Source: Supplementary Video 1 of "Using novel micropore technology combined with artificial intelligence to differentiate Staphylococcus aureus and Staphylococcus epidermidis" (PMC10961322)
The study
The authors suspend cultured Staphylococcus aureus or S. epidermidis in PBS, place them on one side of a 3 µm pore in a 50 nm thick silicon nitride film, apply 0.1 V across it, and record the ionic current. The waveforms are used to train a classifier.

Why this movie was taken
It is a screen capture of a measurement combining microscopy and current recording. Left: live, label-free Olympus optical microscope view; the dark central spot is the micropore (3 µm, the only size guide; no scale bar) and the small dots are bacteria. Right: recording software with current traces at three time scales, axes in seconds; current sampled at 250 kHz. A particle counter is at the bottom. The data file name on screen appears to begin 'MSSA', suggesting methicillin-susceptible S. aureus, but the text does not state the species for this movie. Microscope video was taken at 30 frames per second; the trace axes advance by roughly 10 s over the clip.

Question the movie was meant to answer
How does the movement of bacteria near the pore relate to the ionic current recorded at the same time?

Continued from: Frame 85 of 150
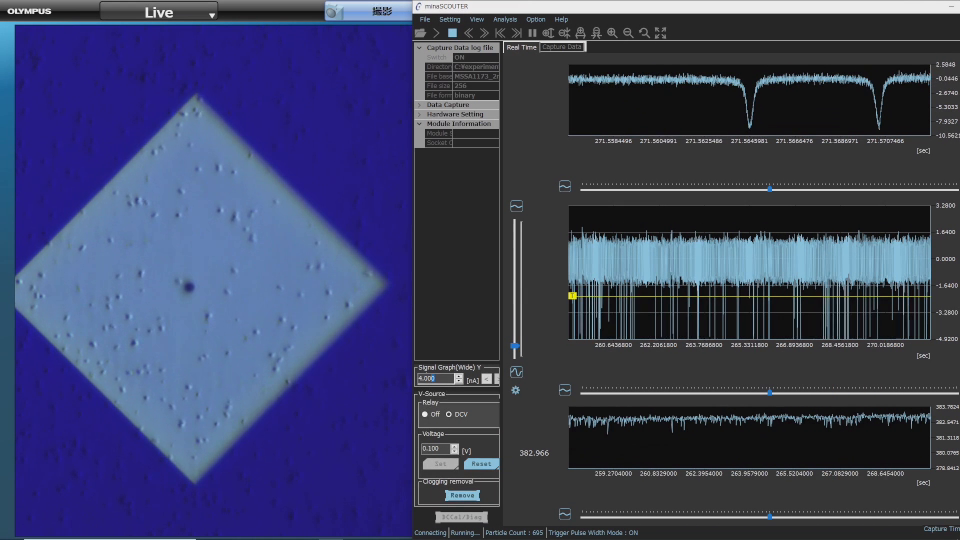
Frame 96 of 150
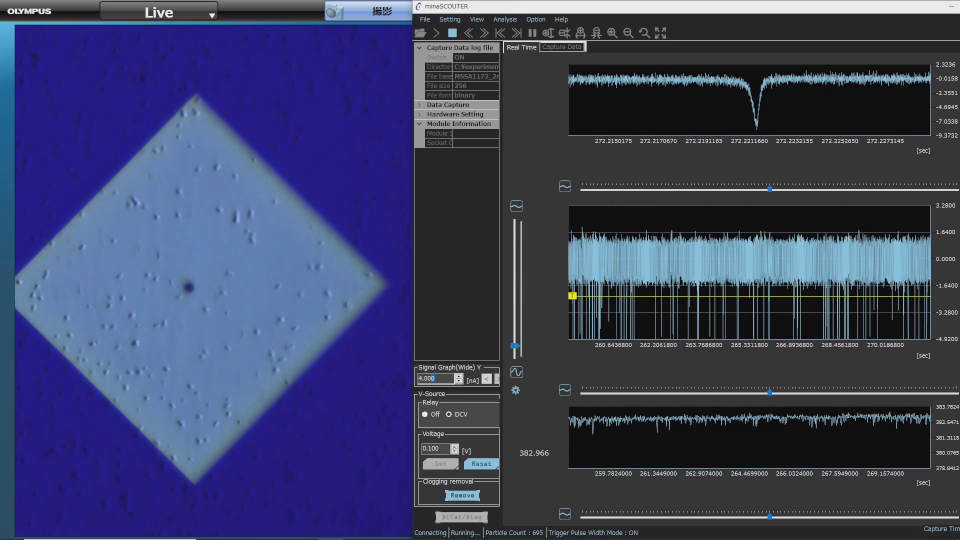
The pore registers one more crossing, at about 272.221 s, with the current falling roughly 8 nA, or 2%, over about 1 ms and recovering in about half that. This body entered the sensing zone more slowly than it left. Every clearly lopsided pulse so far has leaned this way, which supports cocci being held back on the entry side, probably by drag or brief contact at the film, then swept clear. The electronics are an unlikely cause, since filtering would usually stretch the recovery and other pulses are symmetric.

The wide trace gains about 0.5 s, to roughly 270.7 s, and stays level through the 270.244 s crossing, so that body did not lodge.

The coccus touching the rim at frame 85 is gone at 86, so it was probably captured, although no new pulse is displayed for it. The rim then stays clear. A faint small body about 5 µm out at frame 91 disappears before the 272.221 s pulse is displayed at frame 93, and is the only visible candidate. By frame 96 two more small bodies are close to the rim. The counter stays at 695.

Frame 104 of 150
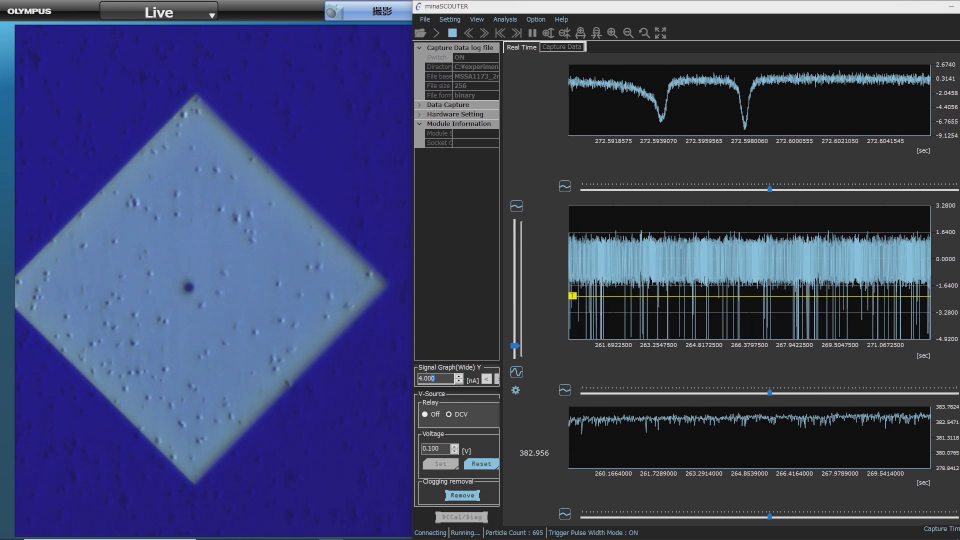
The pore registers two more crossings, at about 272.594 and 272.598 s, only about 3.7 ms apart. The first body takes roughly 7 nA: the current sags for at least 4 ms before a rounded minimum and recovers in about half a millisecond, again as if that cell was held back on the entry side. The second takes about 8 nA (2%) in a narrow, nearly symmetric pulse. Between them the current stays slightly below its later level, perhaps because the follower was already at the edge of the sensing zone. The two small bodies close to the rim at frame 96 are gone at 97, just as this couplet is displayed, so they may be its source.

This is the third such couplet among about 15 displayed crossings. At about five crossings per second, the rate in the middle trace, independent arrivals would give roughly one in the short windows shown. I therefore lean toward some cocci travelling close together, as the visible pair did, but the numbers are small.

The wide trace, now ending near 271.1 s, is level but does not reach these events. Another coccus shows at the rim at frame 102 and is gone at 103. The counter stays at 695.

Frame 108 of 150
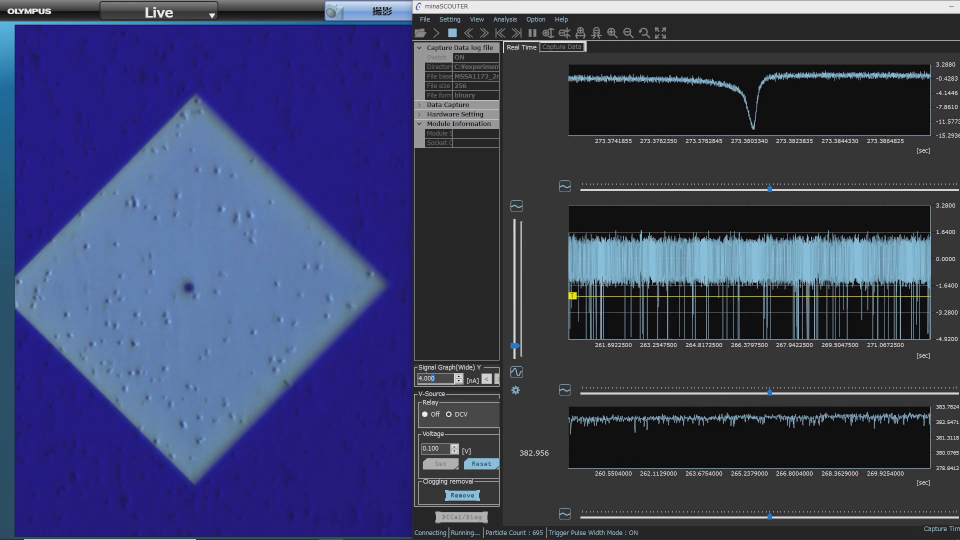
The pore registers two more crossings, at about 273.044 and 273.381 s. The first body takes roughly 7 nA, with the current falling over about 1.5 ms and recovering in well under 1 ms. The second takes about 14 nA (3.7%), the deepest drop displayed so far. Its current sags gently for several milliseconds, plunges, then returns within about 1 ms. Both fit bodies held back on the entry side and then swept clear.

Cells slide along the film into the pore over the same stretch. One that starts about 7 µm out works its way in and lies against the rim at frame 108 with at least one fainter body beside it, just as the 14 nA pulse is displayed. Depths now span about 4 to 14 nA, more than the roughly twofold volume range of single growing cocci. More than one cell in the sensing zone, an attached pair or a small clump is likely for the deepest pulse. Its single minimum shows no separate members, and a path near the wall could add depth.

The wide trace, now ending near 271.5 s, stays level through the 271.361 s crossing, so that body did not lodge. The counter stays at 695.

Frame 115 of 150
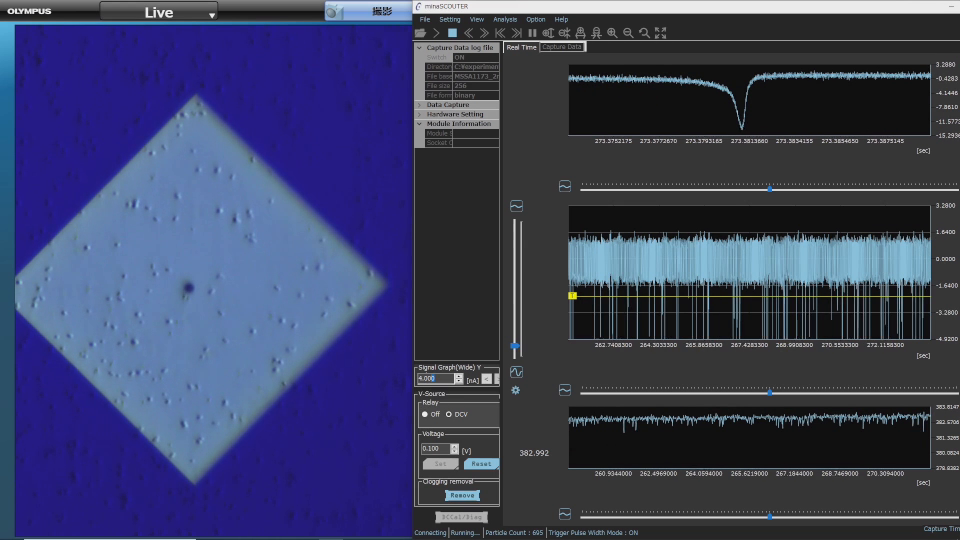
The pore clears and is approached again. The bodies lying at the rim at frame 108 are gone at 109, so they were probably taken in around the 14 nA crossing at 273.381 s. A coccus then comes in from about 7 µm, reaches about 5 µm from the pore's centre at frame 113 and is gone at 114. At frame 115 two small bodies lie against the rim, one just behind the other. At roughly 2 to 3 µm from the centre they are well within the converging field, and they arrived after the 273.381 s pulse was displayed, so they are not its source.

No new crossing is displayed. The close-up shows the same 14 nA pulse redrawn about a millisecond along its axis, and the counter stays at 695. The current was already about 1 nA lower for several milliseconds before that plunge, so that body probably lingered near the rim first. The middle trace, now to 273.7 s, also shows crossings near 273.2 and 273.4 s that the close-up lacks.

The wide trace, now ending near 271.85 s, stays level past the couplet at 271.565 and 271.570 s, so neither body lodged.

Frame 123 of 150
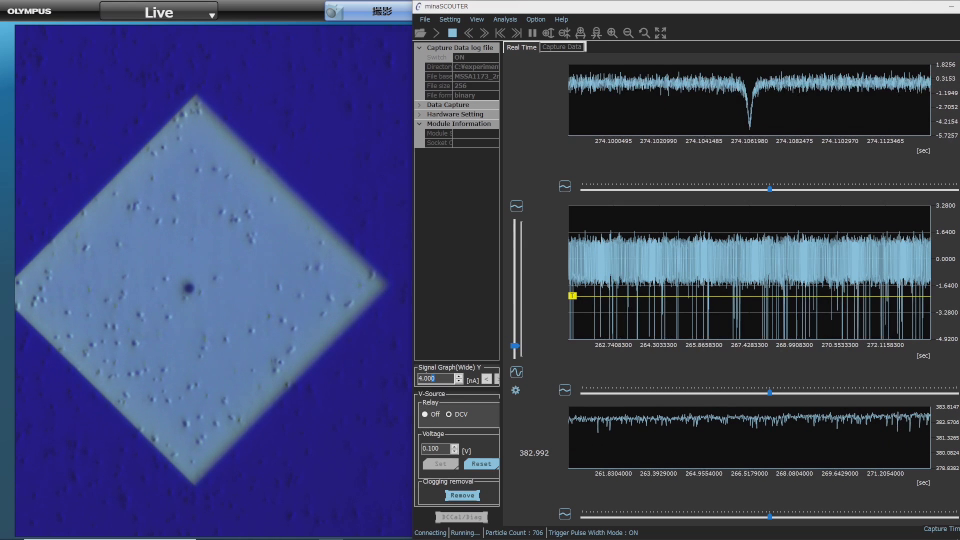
The pore registers three more crossings. Two come about 5 ms apart, at 273.818 and 273.823 s, lowering the current by about 7.7 and 5.7 nA; a third at 274.106 s takes about 5 nA (1.3%). All are narrow and nearly symmetric.

The two bodies at the rim at frame 115 are gone at 116, the very frame in which the couplet appears. Two cells lost and two pulses, in step with the recording clock, make this the clearest link so far between movement and current. It remains circumstantial, because one image spans many pulse widths. More cells follow: one near the rim at frame 117 is gone at 118, others close in around frames 119 and 120 as the third pulse appears, and two more bodies stand by the rim at frame 123.

The counter jumps from 695 to 706 at frame 117, when the close-up had displayed ten new pulses. The two therefore roughly agree, but both follow only about half of the pulses in the middle trace. Couplets are now four among about 20 displayed crossings.

The wide trace, now ending near 272.8 s, stays level past the 272.221 s crossing and the couplet at 272.59 s, so those bodies cleared the rim too.

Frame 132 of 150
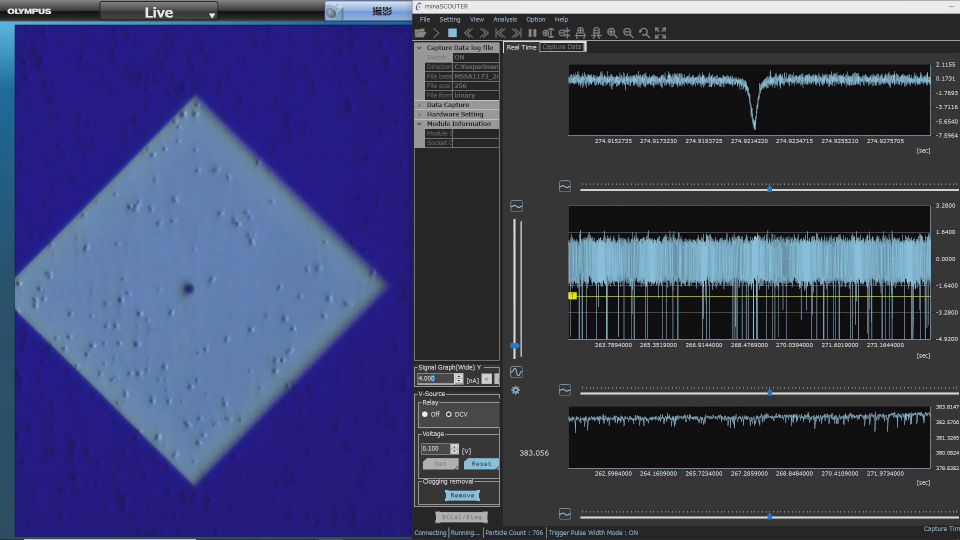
The pore registers four more crossings, and this time cells disappear at its rim in step with most of them. Two crossings come about 7 ms apart, at 274.340 and 274.347 s, displayed at frame 124 just as the two bodies seen at the rim at 123 are gone. A coccus close to the rim at frame 126 has gone in before the 274.588 s pulse appears at 128. A large body, possibly two touching cells, presses on the rim at frame 131 and is gone at 132, when the 274.921 s pulse appears.

The first three bodies lower the current over one to several milliseconds and recover faster, again as if held back on the entry side. The last takes about 7 nA (1.8%) in a narrower, more symmetric pulse. This is the fifth couplet among about 24 displayed crossings. With cells visibly arriving two at a time, that favours some cocci travelling close together.

The wide trace now ends near 273.5 s and stays level past the 14 nA crossing at 273.381 s, so even that body cleared. Its reading has crept from 382.84 nA at the first frame to 383.06 nA, opposite to gradual fouling; warming by a few hundredths of a degree would suffice. The counter stays at 706.

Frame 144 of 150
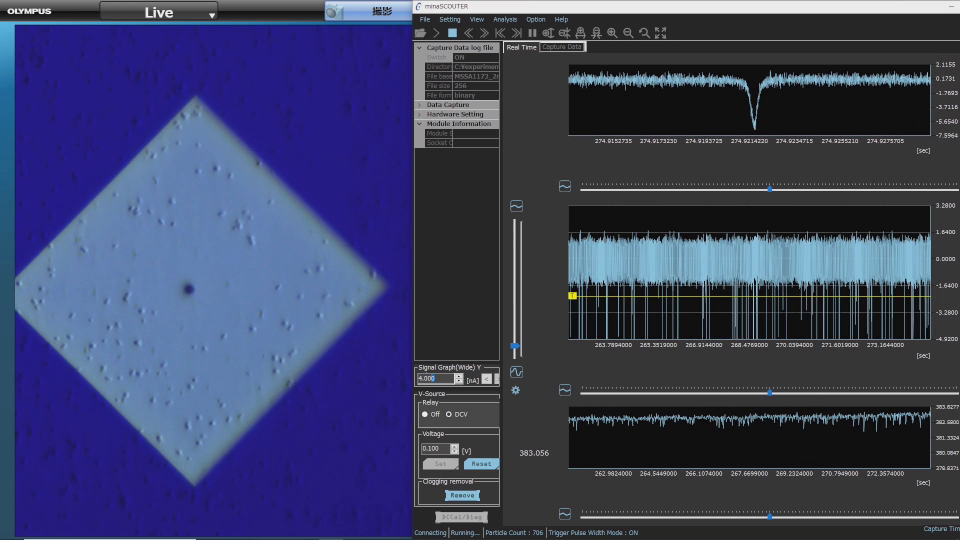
The pore keeps drawing cells in, yet no new crossing is displayed over roughly 0.8 s. Small bodies stand by the rim at frames 133 and 138 and are gone in the next frame. Then two cells lying side by side reach the rim at frame 141, and at 142 both have vanished, leaving the film around the pore clear of nearby cells. Their path, straight inward and ending at the opening, marks them as probable captures, again by two at once.

The close-up still holds the 274.921 s pulse and the counter stays at 706. The middle trace has not refreshed, so it cannot yet show whether these cells gave pulses. Earlier it showed about twice as many crossings as the close-up, so a silent close-up is weak evidence that nothing crossed.

The wide trace gains about 0.4 s, to roughly 273.9 s by its axis. It stays level past the 14 nA crossing and the couplet at 273.82 s, so those bodies cleared rather than lodging. Beyond about 20 µm, cells on the film only jiggle.

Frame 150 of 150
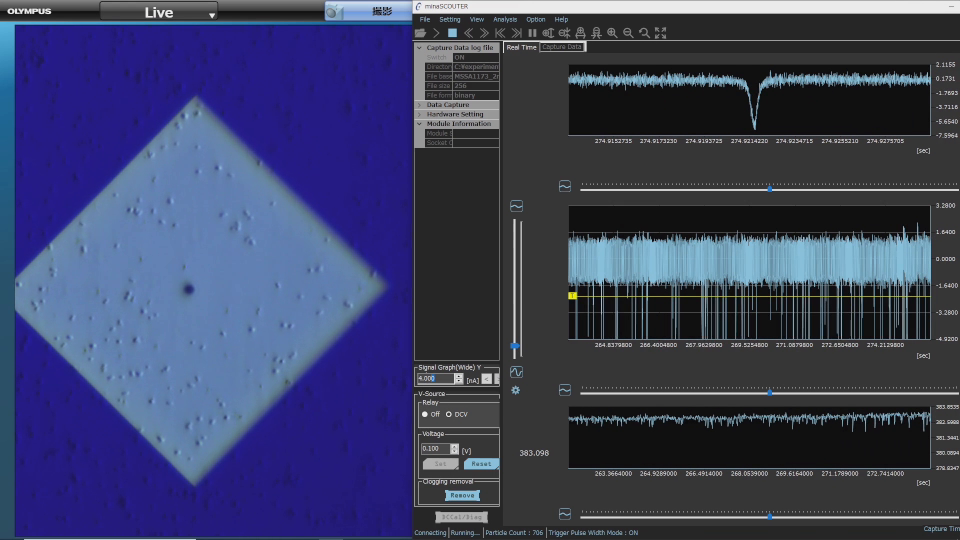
The pore has gone on passing cells during the apparent pause. The middle trace gains about 1 s of record, to roughly 275.8 s, and shows about four crossings after 274.921 s, near 275.0, 275.35, 275.4 and 275.6 s. On the recording clock the last three fall about when cells vanished at the rim between frames 138 and 142. The close-up trace and counter show none of them, so the pause lay in what the software displays and not in the traffic. Another body stands at the rim at frame 145 and is gone at 146.

Two brief upward spikes of about 2 nA, near 274.9 and 275.4 s, are new. A coccus lingering at the rim could lower the current and then release it as it left, if this zero-centred trace follows a moving baseline; an electrical disturbance is also possible.

The wide trace now reaches about 274.3 s and stays level past the 273.82 s couplet and 274.106 s crossing, so those bodies cleared too. Its reading edges up to 383.10 nA, again opposite to fouling. Across the clip, cells near the pore move inward and vanish there, crossings cause transient drops without lasting blockage, and cells far out on the film only jiggle.

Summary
Non-motile staphylococci, probably S. aureus, lie in PBS near a film with one 3 µm pore. Ions carry about 383 nA through it, and a coccus in the sensing zone briefly lowers that current. Cells near the pore are drawn straight into it, at about 3 µm/s on average 12–16 µm out and about 8 µm/s at 4–8 µm. Beyond about 20 µm most only jiggle. Around other points on the film there is no such inward drift. Electrophoresis of negatively charged cells is the likeliest force, but the movie does not separate it from flow.

From 265.46 to 274.92 s, the close-up trace displays about two dozen pulses, mostly 4–9 nA deep (1–2.4%) with a core of about 1 ms. The deepest, at 273.381 s, is about 14 nA (3.7%). The counter rises in batches from 686 to 706. The middle trace shows about twice as many pulses, roughly five per second, so the close-up and counter register only some crossings.

The current recovers after each displayed pulse, and the wide trace, reaching about 274.3 s, shows no new lasting drop. No lodging is detected.

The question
Cells that move inward and vanish at the rim go with brief drops in current, while cells jiggling far out have no evident effect. About 30 cells can be followed to within about 5 µm of the pore's centre before they vanish. The losses line up best with the pulses when images and traces are put on the same clock, though the match is only suggestive statistically. The clearest cases are two bodies at the rim at frame 115, gone at 116 when the couplet at 273.82 s appears; two at frame 123, gone when the couplet at 274.34 s appears; and a large body at 131, gone when the 274.921 s pulse appears.

No pulse is matched to a cell with certainty. A crossing is far shorter than the interval between images, several pulses can compete for one cell, and some crossings (269.338 and 269.474 s) come with no cell visible nearby. The 1 nA step seen at frame 1 predates the clip.

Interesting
1. The pore pulls cells from many micrometres away, faster as they near it. Sure of the motion, moderately sure of electrophoresis. In other thin pores, flow along negatively charged walls opposes negative particles (PMC4985646). Vary and reverse the voltage, and compare speed against distance with uncharged beads.

2. Some cocci arrive together. Five couplets, 4–7 ms apart, exceed the one or two expected by chance at five crossings per second, and pairs are seen vanishing together (frames 70, 115, 141). Moderately sure. Compare intervals in the full recording before and after gentle sonication and at several dilutions.

3. The clearly lopsided pulses fall slowly and recover fast (frames 34, 108). Cocci may be held back beside the film, then swept clear. Moderately sure of the pattern, less of its cause. Coat the film, compare beads, and test mutants lacking wall teichoic acids.

4. The 14 nA drop exceeds what the twofold volume range of single growing cocci would give, and more than one body lay at the rim at about that time (frame 108). It may be a pair or clump; a path near the wall could also deepen it. Weak to moderate confidence. Image cells at the pore with a synchronised high-speed camera.

